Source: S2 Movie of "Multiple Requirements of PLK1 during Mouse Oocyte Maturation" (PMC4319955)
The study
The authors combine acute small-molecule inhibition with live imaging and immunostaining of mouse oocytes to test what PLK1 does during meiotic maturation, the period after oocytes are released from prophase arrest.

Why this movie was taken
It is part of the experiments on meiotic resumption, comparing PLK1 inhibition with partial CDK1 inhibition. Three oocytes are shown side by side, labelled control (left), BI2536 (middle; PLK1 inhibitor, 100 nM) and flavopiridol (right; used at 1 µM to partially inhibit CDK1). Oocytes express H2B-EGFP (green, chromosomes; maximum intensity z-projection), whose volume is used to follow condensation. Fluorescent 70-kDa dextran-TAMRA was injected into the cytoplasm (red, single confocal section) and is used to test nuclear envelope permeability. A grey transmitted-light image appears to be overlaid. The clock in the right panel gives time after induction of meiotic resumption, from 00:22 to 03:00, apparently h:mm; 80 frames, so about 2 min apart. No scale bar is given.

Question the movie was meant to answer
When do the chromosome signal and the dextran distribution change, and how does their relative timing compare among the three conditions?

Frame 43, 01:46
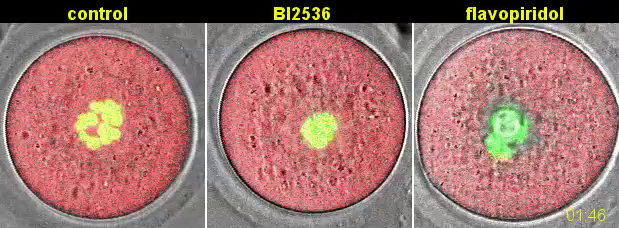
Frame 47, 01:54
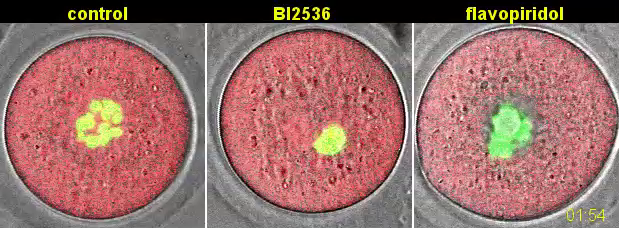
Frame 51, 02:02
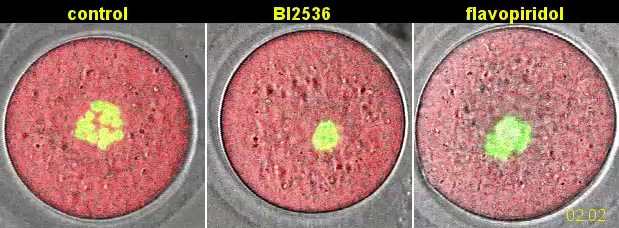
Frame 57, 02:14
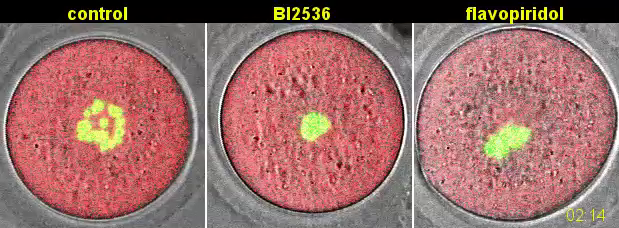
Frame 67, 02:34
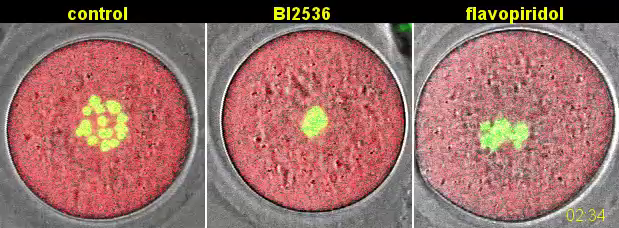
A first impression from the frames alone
Chromosomes stay bunched for about an hour after nuclear opening, then one small body is drawn out on one side. After dextran fills the nucleus, the BI2536 chromosomes remain a smooth closed oval until about 02:46. The cluster then notches, lengthens, and has a small body almost free by 03:00. The control and flavopiridol clusters became knobbly about 20-25 minutes after dextran entry, so late breakdown alone does not explain the delay. Inference: PLK1 may be needed to unclump bivalents, through microtubule-organizing centre remodelling or chromosome-surface changes. The one-sided extraction suggests force from a single local microtubule mass rather than even outward pushing. Late individualization under PLK1 inhibition is partly known. The long closed phase followed by piecemeal release is the less explained part.

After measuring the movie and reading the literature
PLK1-inhibited egg chromosomes stay clumped, then separate late
When the kinase PLK1 is blocked in a mouse egg cell, the chromosomes stay in one clump for longer after the nucleus opens before coming apart, which another group has already reported and linked to microtubules forming on only one side.

When the nucleus of a mouse oocyte opens, its twenty bivalents must be pushed apart before the spindle can arrange them. In the oocyte treated with the PLK1 inhibitor BI2536 this first separation is late. Dextran is half in at 102 min, but the chromosome mass stays a smooth closed oval until about 02:46; it lengthens from 02:38-02:42, notches on the right, and has a nearly free body at 03:00. Its outline grows 15% at 60-62 min after dextran entry, against 30 min in control and 22-26 min in flavopiridol. At 30% growth control is no faster (72-74 against 66-68 min). The firm difference from control is therefore the closed form, in one oocyte per condition. Flavopiridol opens later and loosens sooner, so late opening alone does not explain it.

Delayed unclumping recurs. About half an hour after breakdown one piece holds at least 93% of the chromosome area in 3 of 3 BI2536 oocytes (S3, S5) and 0 of 3 without the drug. S4 agrees from its eighth frame, though not in its first. A smooth oval lasting an hour is seen in only 1 of 4: S3 becomes a crescent within 20 min and S5 breaks up by 0.9 h with loose pieces from the start.

The mechanism is not visible in this movie, which has no microtubule label. In the one labelled BI2536 oocyte, S3, microtubules gather on one side within 10 min, the chromosomes bend round them and single bodies leave from the ends of the crescent. The reader's inference of a local microtubule mass is supported there and inferred here. The alternative, sticky chromosome surfaces, is weakened: the mass is compact before opening in this oocyte and in S3 Fig, but in 0 of 3 BI2536 oocytes of S3 and S5. A contribution remains possible.

The source paper shows the clump in Figs 2A and 3A and S3 and S5 Figs without naming or timing it; it reports depleted organizing centres and small, late spindles. Clift and Schuh, in the same year, reported the effect itself: with BI 2536 individualization is significantly delayed and chromosomes remain clumped at the ends of microtubules from a monopole, because organizing centres fail to fragment. Aurora A knockout oocytes show a related delay. The finding is real, repeats in kind, and is already known, with much the explanation the reader proposed.

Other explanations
1) Chromosome-surface or condensation change makes bivalents adhere. For: compact ball inside the unopened nucleus in the main movie (solidity 0.97 at 01:34), Fig 2A arrowheads and S3 Fig 1:22-1:38. Against: in the last frame before breakdown, the other BI2536 oocytes are not compact, 0 of 3 (solidity S3 0.63 at threshold 110 or 0.82 at 70; S5 0.67; S5+reversine 0.59; reversine alone 0.72), although sampling is about 10 min; H3 pS28 is unchanged (S1D); discrete bivalents appear later. Sole cause about 12%, contributor about 30%. 2) Less microtubule mass, same geometry. For: S4 Fig. Against: Clift & Shuh-type argument in PMC4501430 that other reductions do not give monopoles. Contributor about 20%, sole cause about 5%. 3) General delay by late breakdown or low CDK1. Against: flavopiridol opens later yet loosens 22-26 min after half-entry; n = 1 per drug. About 4%. 4) Already separate but stacked in depth. Against: same clump in three other movies and a dense kinetochore group in S5 Fig at 1:02, itself a top view. About 3%. 5) Projection or saturation hides gaps. Against: same times at three thresholds; small gaps cannot be excluded. About 1%.

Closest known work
PMC4501430 (Clift & Schuh 2015): passages opened, figures not viewed. Same: mouse oocytes, BI 2536, live H2B and MAP4; individualization under an hour in control and significantly delayed with the drug; chromosomes clumped at the ends of microtubules from a monopole; monopole later splits unequally. It quantifies this in Fig 5g-i and rescues the monopolar phenotype with human PLK1. Different: no dextran timing or flavopiridol comparison in the passages read. Left as new: only a timing detail in one oocyte. PMC8102010 (Aurka knockout, 2021): passages opened; delayed individualization with defective MTOC fragmentation, different gene. PMC10014578 (2023): passages opened; human and porcine oocytes cluster chromosomes by actin, mouse normally does not. PMC8786303 (Ki-67 review): not opened, listing only.

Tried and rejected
Went against the reading: +30% hull growth makes control as slow as BI2536; S4 frame 1 has a larger single piece in control than in BI2536, 0.76 against 0.64; pre-opening compactness fails in 0 of 3 other BI2536 oocytes; S3 and S5 clumps are not closed ovals for an hour; S5 has loose pieces from the start. Rejected as explanations: late breakdown (flavopiridol), bleaching, threshold, repeated frames. Not relied on: S3 centroid offsets in dim early frames, where background contributes. Solidity alone was replaced by hull area and form factor. Searches in checks gave no closer paper. Cannot be run here: nocodazole, washout, drug added after opening, chromosome-surface markers, 3D stacks.

